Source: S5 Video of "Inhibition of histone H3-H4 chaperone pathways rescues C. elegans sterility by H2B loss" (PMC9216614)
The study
The authors make worms with deleted or mutated germline H2B genes, including a cancer-associated ("oncohistone") change, H2B E74K (human E76K), and study fertility, cell division and the role of histone chaperones.

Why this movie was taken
To compare oocyte meiosis in control and oncohistone worms, filmed live in utero in anaesthetised animals by spinning-disk confocal. Left, "Ctrl": control strain Mut I (apparently the double knockout of H2B genes his-58 and his-66; the text does not define it outright). Right, "Oncohistone": Mut II (apparently that double knockout plus E74K in H2B gene his-48). Green: GFP::tubulin (microtubules, spindle). Magenta: mCherry::histone (chromosomes); the matching figure also lists a magenta membrane marker, and 25°C, which the movie caption does not mention. One frame per minute, printed clock 0 to 23 min; time 0 is metaphase I. No scale given for the movie.

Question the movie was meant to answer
How do the spindle and chromosomes behave during oocyte meiosis in the oncohistone mutant compared with the control?

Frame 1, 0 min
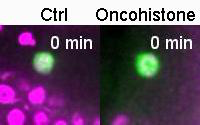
A fertilised C. elegans oocyte in each uterus is about to halve its chromosome set twice, discarding the surplus into two polar bodies. Its meiotic spindle has no centrosomes: in this species, motors and microtubule-binding proteins organise microtubules around six paired chromosomes (bivalents). The spindle normally sits at the cortex, shortens and turns end-on to it. Homologs then separate in anaphase I as microtubules fill the gap between them, and a second spindle forms to separate sister chromatids. H2B is part of the nucleosomes that package these chromosomes, and E74K is expected to weaken the H2B–H4 contact, as human E76K does (PMC8235166), so the experiment asks whether altered chromatin still supports spindle function and clean segregation.

At metaphase I, both oocytes have concentrated GFP::tubulin into one compact spindle, with little tubulin signal elsewhere. Histone signal overlaps the microtubules, so chromosomes lie within each spindle, but single bivalents cannot be resolved. The mutant's chromosomes form a ring with a dim centre, while tubulin fills the whole spindle; bivalents seen end-on would look like this, so orientation could explain the difference from the control. The mutant spindle covers about a third more area, which tilt could also cause. The mutant has therefore assembled a spindle, and no defect is evident yet. The large histone-bright bodies around the control are probably nuclei of neighbouring cells or embryos, not this oocyte's chromosomes.

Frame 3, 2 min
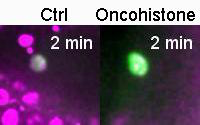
The control spindle is losing microtubules and contracting, while the mutant spindle keeps most of its microtubules and changes shape. In the control, the spindle's area halves and GFP::tubulin falls by about 60% over two minutes; histone signal falls much less, so tissue drift out of focus cannot explain most of the loss. In wild-type oocytes, the anaphase-promoting complex triggers spindle shortening, then rotation, and homologs start to part as shortening continues (PMC10775986); microtubules at the poles disassemble during metaphase and early anaphase (PMC5684144). The control is probably entering this transition.

The oncohistone spindle loses only about 15% of its area and tubulin and goes from round to an asymmetric oval, with a histone-bright spot now inside it. This could be a tilting spindle that brings a different chromosome into focus, or a real change in its organisation. Neither oocyte shows two separated chromosome masses, so anaphase is not yet evident. The mutant has not contracted as the control has, but one pair of oocytes, with time zero set separately for each, cannot establish a delay.

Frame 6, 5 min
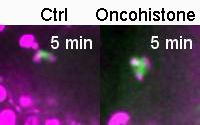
Both oocytes have entered anaphase I, but the control separates its chromosomes into two sets while the oncohistone oocyte holds them in three clumps. In the control, spindle size and GFP::tubulin level off at 3–4 min and histone signal moves to the rim around a tubulin core; by 5 min a histone mass lies at each end of a short, bowed bridge of GFP::tubulin. This fits homologs separating after separase cuts cohesin; in other work on this species, microtubules between the sets help push them apart (PMC5684144).

The mutant spindle contracts mainly between 2 and 4 min, losing more than half its tubulin signal, and histone-bright clumps emerge at 4 min. At 5 min, three clumps surround the remaining microtubules. The spindle may be separating chromosomes in more than two directions, or unevenly, perhaps because altered chromatin weakens their organisation or attachment. A tilted view of one split set facing another could look similar.

The mutant contracts about two minutes after the control, yet separated chromosomes are evident in both by 5 min. Its lag in contraction therefore does not become a lag in anaphase I here, and the clearest difference is in the pattern of separation.

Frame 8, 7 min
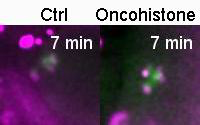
The control has finished moving its homologs apart and is dismantling its anaphase microtubules, while the oncohistone oocyte spreads three chromosome clumps around a microtubule core that remains. In the control, GFP::tubulin between the two histone masses is largely gone by 6 min. At 7 min the masses lie farther apart, and weak, diffuse tubulin surrounds only one. That could be the retained set gathering microtubules for meiosis II, with the tubulin-poor set bound for the polar body, but no extrusion is visible and tissue drift blurs both masses.

In the mutant, the same three clumps persist and move modestly farther apart as the tubulin between them dims. Two are compact; the third is broader and overlaps microtubules, yet the three carry similar amounts of histone signal, roughly a third each. Their persistence favours real three-way separation, probably from a multipolar spindle. If one of two equal sets had simply split in two, the third clump should hold about half the chromatin, which fits less well, although a tilted view is not excluded. Midzone microtubules lasting longer than in the control may reflect slower anaphase exit or disorganised midzone disassembly.

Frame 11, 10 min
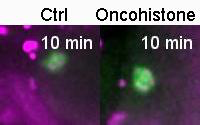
Both oocytes are now building a second meiotic spindle, so the oncohistone oocyte has moved on to meiosis II despite its irregular anaphase I. In the control, GFP::tubulin gathers steadily around one histone mass and by 10 min forms an oval spindle nearly as large as its first, while the other mass stays tubulin-free and lies farther away. Its histone signal is a little under half the metaphase I value, as expected if one homolog set was retained and the other is probably the first polar body.

In the mutant, the three clumps stop being distinct by 8 min, when microtubules form a curved band along histone signal. By 9 min the band has rounded into a spindle with a histone spot at its edge, and at 10 min that spot sits apart, without tubulin. The spot may be the polar body or chromosomes left outside the spindle, and holds only about half as much histone signal as one earlier clump. The new spindle keeps roughly 80% of the metaphase I histone signal, so much of the chromatin in the other clumps was probably recaptured, leaving extra chromosomes; a single focal plane makes this estimate rough. This timely reassembly weakens the idea of slow anaphase exit.

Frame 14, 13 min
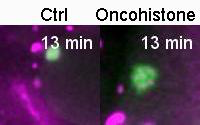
The control's meiosis II spindle is contracting, while the oncohistone spindle goes on enlarging. In the control, the loose oval rounds up and brightens by 12 min and has lost about half its area by 13 min, with histone and GFP::tubulin tightly overlapping. This fits the shortening that precedes anaphase II in wild-type oocytes. Total tubulin signal barely changes as the spindle rounds up, so existing microtubules are probably being packed into less space, although an end-on view or better focus could contribute. Its sister chromatids have not visibly separated.

The mutant spindle widens from 11 to 12 min and stays broad at 13 min, covering slightly more area than its own first spindle and over one and a half times the control's largest second spindle. Its interior is mottled, with faint histone spots scattered through it. Extra chromosomes retained after the three-way anaphase could be nucleating microtubules in several places. The mottling itself is weak evidence of disorder, because chromosomes viewed end-on in a well-focused spindle would also look patchy, and tilt could exaggerate the width. The tubulin-free histone body outside persists without being recaptured, making a polar body or permanently excluded chromosomes likely. A meiosis II delay is possible but not yet established.

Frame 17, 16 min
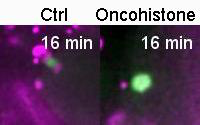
The control has entered anaphase II and is separating its sister chromatids, while the oncohistone spindle is only now contracting. In the control, histone signal emerges at the spindle's inner edge at 14 min. By 15–16 min a histone mass lies on each side of a shrinking, dimmer band of GFP::tubulin, as in its anaphase I. This fits loss of the remaining cohesin, with midzone microtubules between the sets. The outer set, probably destined for the second polar body, is partly obscured by a bright neighbouring histone body.

The mutant spindle stays broad and mottled at 14 min, begins tightening at 15 min and by 16 min is compact, round and bright at little more than half its greatest area, a stage the control passed between 12 and 13 min. Its meiosis II contraction is therefore running three to four minutes later than the control's, perhaps because mis-sorted chromosomes slow spindle organisation. The excluded histone body remains outside, and no chromatid separation is visible.

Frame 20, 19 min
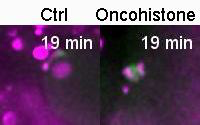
The control has completed chromatid separation and is turning its retained set into a pronucleus, while the oncohistone oocyte is only now entering anaphase II. In the control, the inner histone mass moves away from the midzone at 17 min, then swells into a smooth oval by 19 min, as GFP::tubulin fades to a faint remnant on its outer side. Chromatin is probably decondensing inside a new nuclear envelope that imports mCherry::histone, although better focus may add to the abrupt final change. The small tubulin-free body nearby is probably the first polar body.

In the mutant, the spindle shrinks and loses tubulin by 17 min, becomes two-lobed at 18 min and splits into two histone masses flanking microtubules at 19 min. The lag is therefore still about three to four minutes. Unlike its anaphase I, this separation looks two-way, so the spindle probably regained bipolarity, but equal chromosome numbers cannot be inferred. The excluded histone body remains outside this division.

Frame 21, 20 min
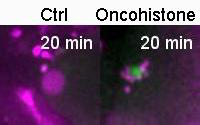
The control's maternal pronucleus is expanding, while the oncohistone oocyte's anaphase II midzone is condensing with ragged chromatin around it. In the control, the retained nucleus is larger, rounder and evenly filled with dilute histone signal at 20 min; its area and total histone signal have both more than doubled in a minute, as expected if chromatin decondenses while a sealed envelope imports protein. Focus may add to this growth, since the surrounding tissue also shifted. The last midzone GFP::tubulin has nearly gone, and the small compact body stays beside the pronucleus, consistent with a polar body.

In the mutant, GFP::tubulin concentrates into one bright central focus as the total signal falls, much as the control's midzone did at 17 min, so the focus itself looks like ordinary midzone bundling, perhaps helped by polar body cytokinesis. The two histone masses are less ordinary: they become ragged, forming a broken arc around the focus with one piece extending outward. Chromatids may be lagging or scattering, but a tilted, end-on view could also produce this arc. The two-way separation inferred at 19 min now looks less secure. The excluded histone body remains apart, and no pronucleus has formed.

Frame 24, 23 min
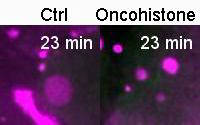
The oncohistone oocyte finishes anaphase II and probably begins forming a nucleus, while the control's pronucleus stays large and dilute. In the mutant, chromatin stretches around the tubulin focus at 21 min, then parts into two distinct histone masses of nearly equal signal flanking it at 22 min. That compact focus is probably a bundled midzone, so the ragged arc at 20 min was mostly transient.

By 23 min the mutant's midzone GFP::tubulin is nearly gone, and both sets appear as smooth round bodies. The inner one nearly triples its histone signal in a minute while the outer one does not, as expected if only the retained set has gained an envelope that imports mCherry::histone; the control's retained set made a similar jump between 18 and 19 min, about four minutes earlier. The outer body is probably the second polar body. A focus shift makes these identities uncertain. The small excluded body reappears. A faint extra body was already present well away from the spindle at 21 min, so it was probably not shed as the two masses parted; it could be chromatin lost earlier or the sperm nucleus.

The control nucleus remains larger and more dilute than the mutant's, consistent with further decondensation and import. The mutant thus completes division late, but chromosome number remains unknown.

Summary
The fertilised oocyte uses two centrosome-free spindles, built around its chromosomes, to remove first homologs and then sister chromatids into polar bodies, leaving one maternal set to form a pronucleus. Both oocytes start with a compact metaphase I spindle (0 min) that shrinks and loses GFP::tubulin, the control by 2 min and the mutant by 4 min. At 5 min the control has two histone masses flanking midzone microtubules, while the oncohistone oocyte has three clumps around a tubulin core. Both assemble a meiosis II spindle by about 10 min; the control's holds a little under half its metaphase I histone signal, the mutant's roughly 80%.

The control spindle contracts by 13 min, separates chromatids at 15–16 min, and forms a swelling, dilute histone-filled nucleus from 19 min. The mutant spindle stays broad at 12–14 min, contracts at 16–17 min, and separates two masses at 19 min. Its chromatin looks ragged at 20–21 min, then parts again at 22 min. By 23 min its midzone tubulin is nearly gone and several round histone bodies remain, one probably the new pronucleus. Polar body identities are inferred, because the membranes cannot be followed.

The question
The movie answers partly. The oncohistone oocyte builds both spindles and completes two rounds of separation, but its anaphase I chromosomes form three clumps (5–7 min) instead of the control's two, and most of its histone signal stays with the second spindle. That spindle is larger (12–14 min), and anaphase II comes three to four minutes late (19 against 15–16 min). Separation in anaphase I is evident in both by 5 min, so most of the lag accumulates in meiosis II, although the mutant's first spindle also contracts about two minutes later and time zero was set separately for each oocyte. The frames suggest probable missegregation and slower meiosis II. They do not show chromosome number, individual chromosomes or how often this happens, and spindle tilt and a single focal plane could mimic some features. The control apparently lacks two H2B genes, but its pace is close to that of the wild-type oocyte in the study's S2 movie, whose second spindle contracts at about 13 min.

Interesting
1. The mutant's three-clump anaphase I is followed by a second spindle holding most of the original histone signal, and then by a mostly two-sided anaphase II. The oocyte may recapture scattered chromosomes and regain bipolarity. Confidence is moderate for three clumps, low to moderate for recapture, because the signal comes from one plane. Three-dimensional imaging with a spindle-pole marker such as ASPM-1, and chromosome counts by FISH, would test this.

2. The mutant's meiosis II spindle covers over one and a half times the control's area before its late contraction, although its first spindle was already about a third larger. Extra retained chromatin could nucleate more microtubules, or APC/C activation could be late. Confidence is moderate for the lag in this oocyte, low for its cause. Many oocytes could be timed and spindle volume compared with chromosome number, with and without checkpoint proteins such as MDF-1.

3. The mutant's largest histone body at 23 min is slightly smaller and clearly brighter than the control nucleus at 19 min, and a faint extra body lies nearby. Chromatin may decondense slowly, or the nucleus may hold extra chromosomes; the extra body may be a micronucleus or the sperm nucleus. Confidence is low, given focus and uncertain staging. Longer imaging with a nuclear envelope marker and separately labelled sperm chromatin would decide.

